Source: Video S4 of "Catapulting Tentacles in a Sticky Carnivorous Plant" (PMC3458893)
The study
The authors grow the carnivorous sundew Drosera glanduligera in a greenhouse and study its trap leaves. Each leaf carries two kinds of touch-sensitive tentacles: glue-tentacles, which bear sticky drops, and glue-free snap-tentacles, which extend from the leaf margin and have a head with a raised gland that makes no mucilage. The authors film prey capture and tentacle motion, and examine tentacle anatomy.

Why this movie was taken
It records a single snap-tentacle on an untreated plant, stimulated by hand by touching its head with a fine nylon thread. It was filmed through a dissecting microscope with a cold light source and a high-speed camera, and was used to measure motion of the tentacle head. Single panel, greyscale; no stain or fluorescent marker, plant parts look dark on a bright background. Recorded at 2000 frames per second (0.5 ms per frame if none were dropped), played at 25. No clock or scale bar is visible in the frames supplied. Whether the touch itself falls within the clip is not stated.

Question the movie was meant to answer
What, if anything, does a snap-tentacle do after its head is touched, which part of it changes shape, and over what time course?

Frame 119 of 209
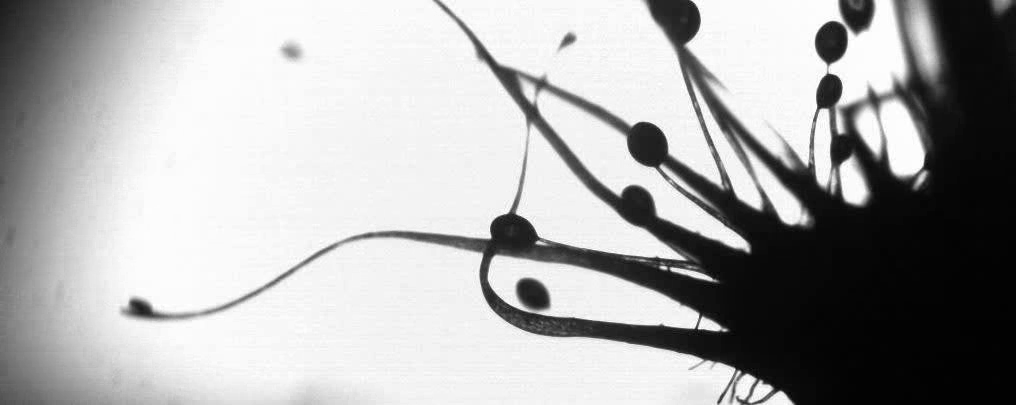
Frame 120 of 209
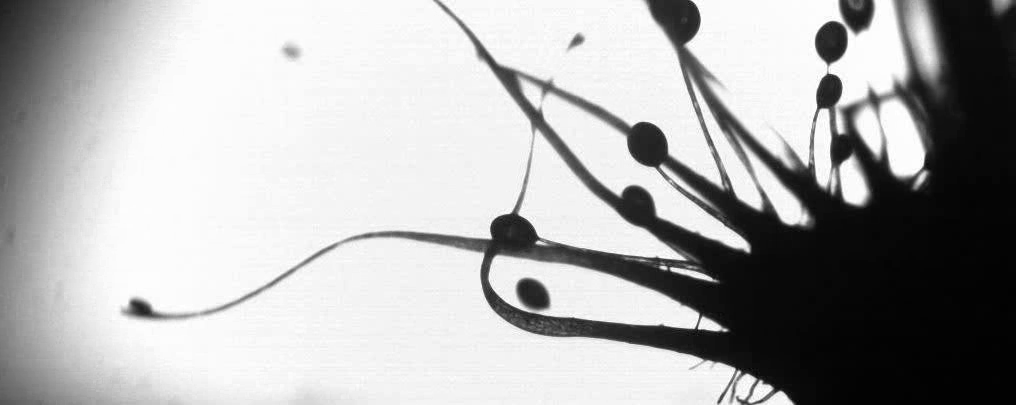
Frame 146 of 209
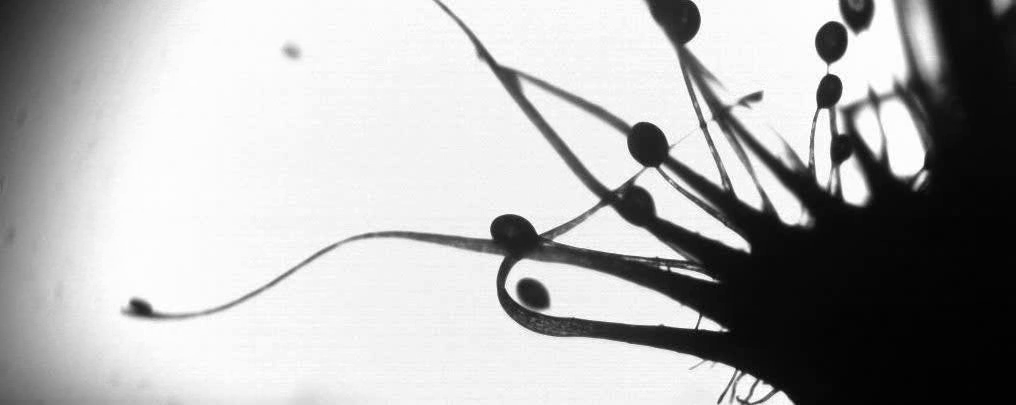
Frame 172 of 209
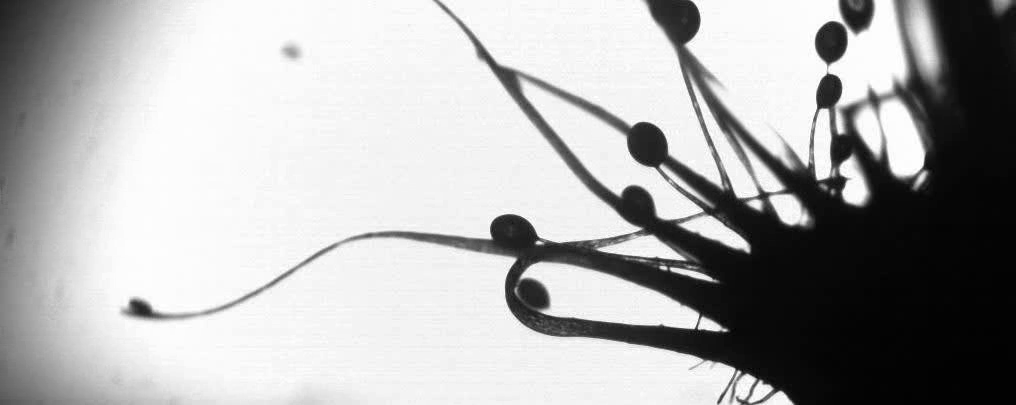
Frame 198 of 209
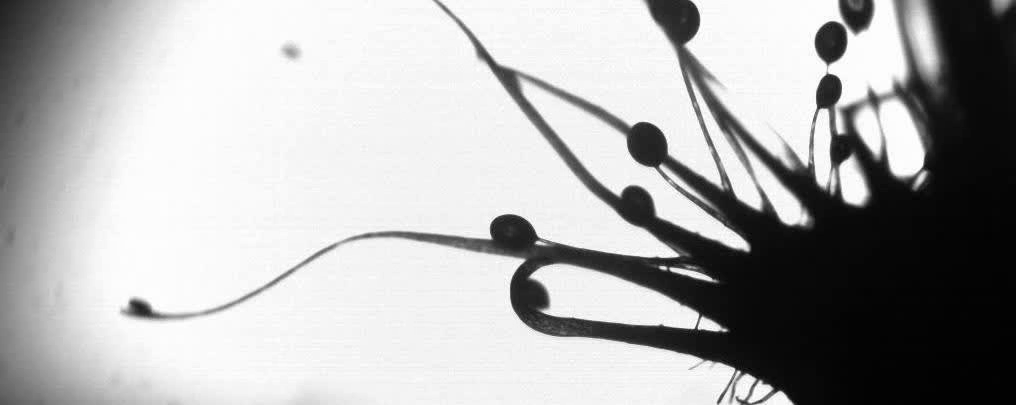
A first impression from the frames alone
The inner face of the hinge seems to fold at one point while the outer face stays smoothly curved. In the close-ups from about frame 125-131 to frame 173, the bright space inside the C appears to end in an angular corner, clearest around frames 137-161. The two inner edges meeting there look fairly straight, while the outer outline remains a smooth arc. My running notes said no fold was resolved; this outline argues against that. A sharp inner corner with a smooth outer arc is what local buckling or collapse on the compressed side would give (inference). It appears at about the time the turning starts to slow, so the fold could be a step at which the drive loses efficiency or the hinge is irreversibly damaged. The notes cite other work calling this movement destructive to hinge tissue; cells cannot be resolved here. The corner spans only a few source pixels and lies near an out-of-focus drop, so it could be an edge artefact.

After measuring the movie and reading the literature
Hinge "fold" is a tilted-ribbon silhouette effect
The sharp inner corner seen in the one bending sundew tentacle filmed is really in the picture, but it slides along the stalk as the outline of a smoothly bent, slightly tilted flat ribbon would, so it is not evidence that the tissue folded.

When a snap-tentacle of Drosera glanduligera fires, its flat hinge bends into a C. The first reader saw the inner side of that C end in a corner while the outer side stayed round, and suspected that the compressed face had folded. The test below rests on one tentacle firing once; no tissue landmark could be followed through the hinge, and none of the four other movies allows the same outline test.

The corner is in the pixels. At frame 144 the inner outline peaks at 0.108/px, about five times a concentric bend, while the outer edge never exceeds about 0.043/px. It survives without drop correction and lies 28 px from the out-of-focus drop at frame 119 and 9 px at frame 149; from frame 161 the drop interferes.

Sharpness alone does not reveal its cause: a simulated inner-only notch with a smooth outer edge is just as sharp. Three other features separate the two. First, the corner slides about 35 px along the outer edge, whereas the simulated notch stays put. Second, the outer edge is flattened exactly opposite the corner, as in a simulated tilted strip but not in the notch. Third, at four of four arc positions that turn past edge-on, projected width falls to a minimum at 83-84 degrees and then recovers; a fifth position does not turn far enough. A width law fitted only to the early bend predicted that recovery within 0.75 px rms in four of four. Crushed tissue would not be expected to recover at the same angle everywhere.

So the corner is best read as a flat, smoothly bent strip seen at a slight tilt: where it turns edge-on, the visible inner outline passes from one margin to the other. The fit is imperfect. Recovery is 1.2 px larger than predicted at two positions, the corner slides further than in the model, and its tangent drifts from 70 to 83 degrees before settling. The tilt is inferred, not measured, and a small crease hidden within the corner, or a travelling one, is not excluded.

The corner does not mark a moment of failure: it grows gradually from about frame 104 until the drop interferes.

The authors do report fractured inner-face cells at several sites in SEM, presumably from local buckling, and link this to the one-shot action; a later paper calls the movement tissue destructive. This movie neither confirms nor excludes that. Its inner corner should not be used as evidence of buckling or its timing. Two synchronised views would settle what remains.

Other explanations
(a) Fixed inner-face buckle as main cause (about 5%). For: corner far sharper than a concentric bend; adaxial cell fracture in SEM. Against: the proper control, an untilted strip with a growing inner-only notch and a smooth outer edge, also makes a sharp corner (0.104-0.160/px), so sharpness alone cannot discriminate. But its corner stays near one place (outer arc 110 to 115 px, movie 136 to 101), its outer edge is not flattened (0.021-0.036 at the corner), and width at 110 px only falls (11.7 to 9.4 px), without the recovery seen in 4 of 4 testable positions. My earlier whole-strip kink was not a fair model of an inner-only fold and is dropped as evidence. (b) Travelling fold or bending front (about 4%). For: the corner does move proximally; not modelled. Against: it does not by itself predict the 83-84 deg minimum in 4 of 4 positions or the held-out width recovery. (c) Drop, threshold or compression artefact (about 1% for f107-155; a real contributor from f161). (d) Fine distributed cell buckling: neither seen nor excluded. S5 hinge texture rises from 27.7 to about 30 grey levels while the base stays near 11.3; this weakly favours wrinkling but is confounded by tilt, focus and tissue leaving the box. (e) Tilt plus a small real crease together: not excluded.

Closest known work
PMC3458893 (source, opened; nearest): same hinge; adaxial cell fracture or buckling by SEM. Differs: several small sites seen after bending, no outline or timing analysis. What is left as new is only a caution that the corner in Video S4 is explained by viewing geometry. PMC9740574 (opened at passages): calls the D. glanduligera motion tissue destructive and irreversible at hinge zones, and notes its own videos are 2D projections of 3D motion; no fold measured. PMC8150269 (opened at passages): hydraulic, irreversible snap-tentacle motion; no hinge fold. One search for corners in bent-ribbon silhouettes found nothing relevant.

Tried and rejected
Drop or threshold artefact for f107-155: rejected. Edge-on concentric bending: too blunt; a thick untilted strip gives 0.044-0.075/px with width staying about 16 px. Fixed inner-only notch: matches sharpness, fails on position, outer flatness and width recovery. Whole-strip kink: withdrawn as an unfair control; its 190-deg rows and the tilted 190-deg row picked the wrong feature. Onset tied to slowing: curvature rises gradually from f104 or earlier; the steeper rise after f160 coincides with drop contact. Tissue landmark tracking: bump lost behind other parts. S5 texture as a buckling read-out: inconclusive.

